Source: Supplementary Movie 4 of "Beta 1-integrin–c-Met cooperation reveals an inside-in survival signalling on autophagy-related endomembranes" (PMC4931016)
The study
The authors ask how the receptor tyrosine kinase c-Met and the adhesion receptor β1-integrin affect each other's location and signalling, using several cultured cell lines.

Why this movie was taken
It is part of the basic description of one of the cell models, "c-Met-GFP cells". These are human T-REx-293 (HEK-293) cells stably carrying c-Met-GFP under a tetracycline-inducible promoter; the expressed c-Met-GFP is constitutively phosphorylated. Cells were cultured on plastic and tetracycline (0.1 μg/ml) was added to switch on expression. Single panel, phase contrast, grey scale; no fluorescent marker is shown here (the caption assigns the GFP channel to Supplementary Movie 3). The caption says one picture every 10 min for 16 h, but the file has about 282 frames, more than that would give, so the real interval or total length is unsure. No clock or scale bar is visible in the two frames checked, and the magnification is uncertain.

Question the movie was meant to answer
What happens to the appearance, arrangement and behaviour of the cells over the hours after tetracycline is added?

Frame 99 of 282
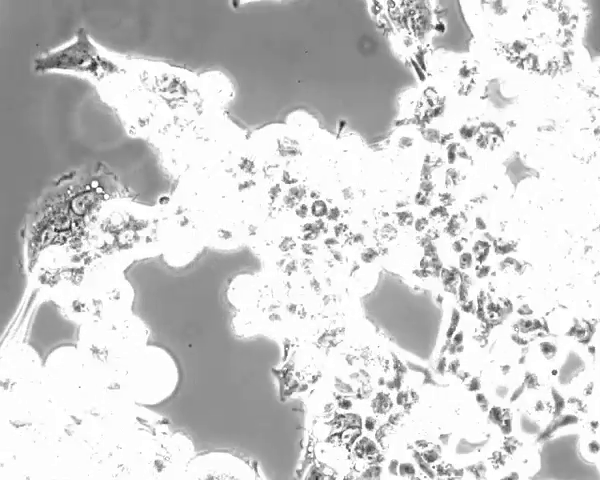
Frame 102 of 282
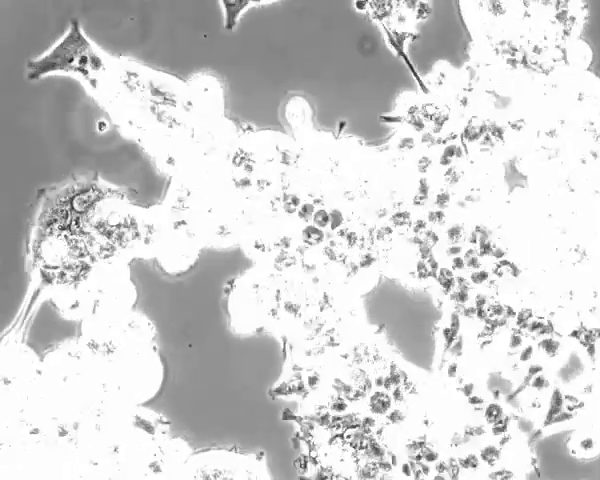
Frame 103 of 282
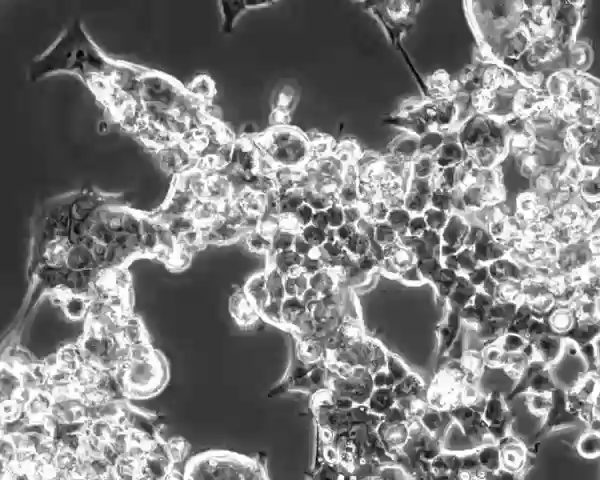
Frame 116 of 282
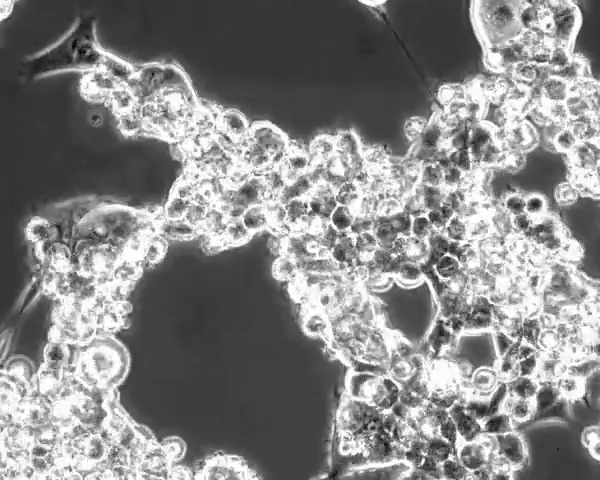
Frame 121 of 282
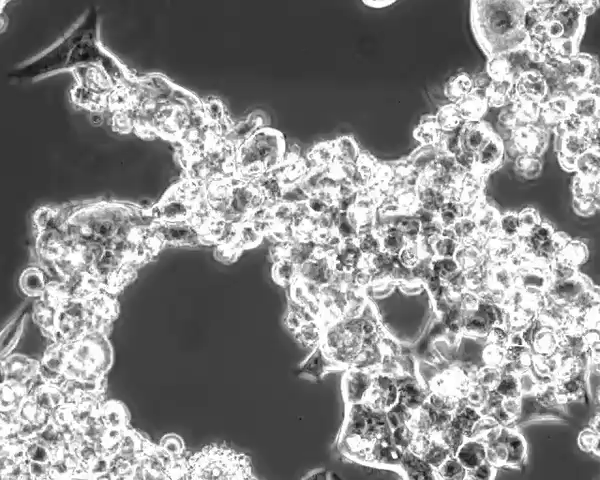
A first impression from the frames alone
The broad flat granular patch that resists detachment seems to turn into one of the giant smooth domes. Seen: the thin granular patch is still flat at frame 102, arches at its margin by frames 113-122, becomes a smooth half-dome by 129, is a large rounded body several small-cell widths across at 137-145, then collapses into the clump by 153-158. Domes elsewhere have a similar granular interior. Earlier notes say that flat patches and several domes are both dim in the GFP movie. Known: a spread cell becomes a sphere when adhesion fails, and a giant or multinucleate cell would make a giant sphere. Inference: at least some domes may be rounded giant, polyploid or fused HEK cells, not epithelial cysts. That would tie together three separate puzzles: flat fused-looking patches, late detachment, and dim oversized domes. Swelling and crumpling would then need giant-cell blebbing, or lifting of a patch of several cells over trapped fluid.

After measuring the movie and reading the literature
A dome rises beside the flat cell patch
In one movie of kidney-derived cells losing their grip after Met is switched on, a smooth dome rises at the sheet's left edge, and the one dome that could be traced starts mainly in the thicker, brighter cells next to a flat patch, not as that flat patch rounding up.

When c-Met-GFP is induced, the HEK sheet pulls in, rounds up and detaches; the paper reports this as floating, viable colonies. The first reader asked whether a flat granular border patch, which holds on late, rounds up into one of the oversized smooth domes. If so, the domes might be giant or fused cells.

What cannot be tested comes first. No nuclear or membrane dye, z-stack or untreated movie exists, so cell number, a lumen and dependence on Met are open. Only one dome could be traced to its origin.

That dome is real. An arch appears at about frame 113, is a clean half-dome by 129 and part of a crumpled clump by 153-159. It forms between the two display jumps (102/103, 121/122) and is also visible in GFP.

The conversion is not supported. The arch starts right of the patch, in a granular arm of cells, and a flat left margin coexists with the dome until 122-123. Two of two bodies in the dome were in the arm at frame 112. In a grid control with return test, 8 of 11, 19 of 19 and 19 of 22 arm points enter the dome, from frames 103, 107 and 110, against 2 of 11, 3 of 13 and 3 of 18 patch points. GFP agrees: the patch is near local background before 112 while the arm is clearly positive. The first reader's own refutation, a dome rising beside the patch, is largely met.

Several results limit this. Fewer than half of the arm and patch grid points passed, and they overlap. Many patch points end just outside my dome boundary, so patch cells may join its left foot. None of three patch bodies could be followed. A different background makes the patch dim rather than empty.

What the dome contains is undecided. Another dome, at upper right, buckles and re-rounds at 145-149; its interior correlation falls from about 0.95 to 0.61 and recovers, while the mass beside it does not drop. That would suit a fluid-filled shell. Its GFP centre dip is clear at 150 but weak at 144 and 153, the left dome has none, and an outline measurement missed the buckling. A sphere at the bottom edge turns blebby, as one large cell might.

The paper's relevant figures and the supplements searched do not mention domes or flat patches. Fluid-filled domes peeling from the substrate are well known in kidney epithelial sheets. What remains is one possible HEK example of that. Interest is low.

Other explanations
A. The flat patch is a giant, fused or polyploid cell that rounds into the dome (about 8%). For: same place, lamella vanishes as the dome completes, granular interior. Against: 2 of 11, 3 of 13 and 3 of 18 reliable patch points enter the dome; coexistence at 113-123; GFP difference; several nucleus-like bodies. Rounding alone raises projected GFP, so the GFP difference is not decisive. 
B. The patch supplies much of the dome wall as several cells (about 15%). For: flow and several grid points end at the dome's left foot, near my boundary. Against: dome points trace to x>=95 in 22 of 22, 23 of 24 and 28 of 29 reliable cases; but 0 of 3 patch bodies could be followed, so their fate is open. 
C. The arm holds one large cell that rounds or blebs (about 15%). For: only two clear bodies at 112, smooth outline, no GFP centre dip in this dome; a sphere at the bottom edge turns blebby at 119-134. Against: many overlapping round outlines in later frames, though some may be cells above or below. 
D. Display or focus artefact (about 2%). Against: it forms in a stable display block and is seen in GFP.

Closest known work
Nearest opened: PMC10690596 (passages). Domes in confluent epithelial monolayers (MDCK) enclose fluid between sheet and substrate; fluid peels the sheet off, cell number stays almost unchanged, and domes can contract through local loss of integrity. Same: smooth dome lifted from a sheet; transient loss of shape. Different: lumen shown there, inferred here; polarised confluent sheet there, loosening HEK-293 sheet with induced c-Met-GFP here. Left as new: only the setting, in one movie. 
PMC8358442 (opened, passages): ovarian cancer spheroids in suspension gain a changing lumen; other cells, other cause. 
Not opened, search results only: PMC6199859 and PMC5923373 (flat polyploid giant cells in other lines); PMC4743853 (autocrine MET activation and anchorage independence in MDCK). I found no paper on HEK-293 domes or on flat HEK patches rounding into domes in 8 searches.

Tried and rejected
Patch-body tracks failed the return test, 0 of 3, and say nothing on fate. Dense flow was too weak alone, so template tracks and a grid with return test were added. Outline tracking of the upper-right dome missed the buckling; interior correlation caught it. Circle fits for the upper-right dome at 127-135 and the lower-left sphere were unstable and not used, so no volume ratio is claimed. A floating cell as GFP comparison was too dim to use. Tracing the upper-right dome before 103 failed through saturation. 'All domes are dim' is not general: left and upper-right domes are about 0.6 of the main mass (14.0/22.3, 13.8/24.0), but the lower-left sphere at 138 reads 20.7, close to the mass at 137 (22.3).

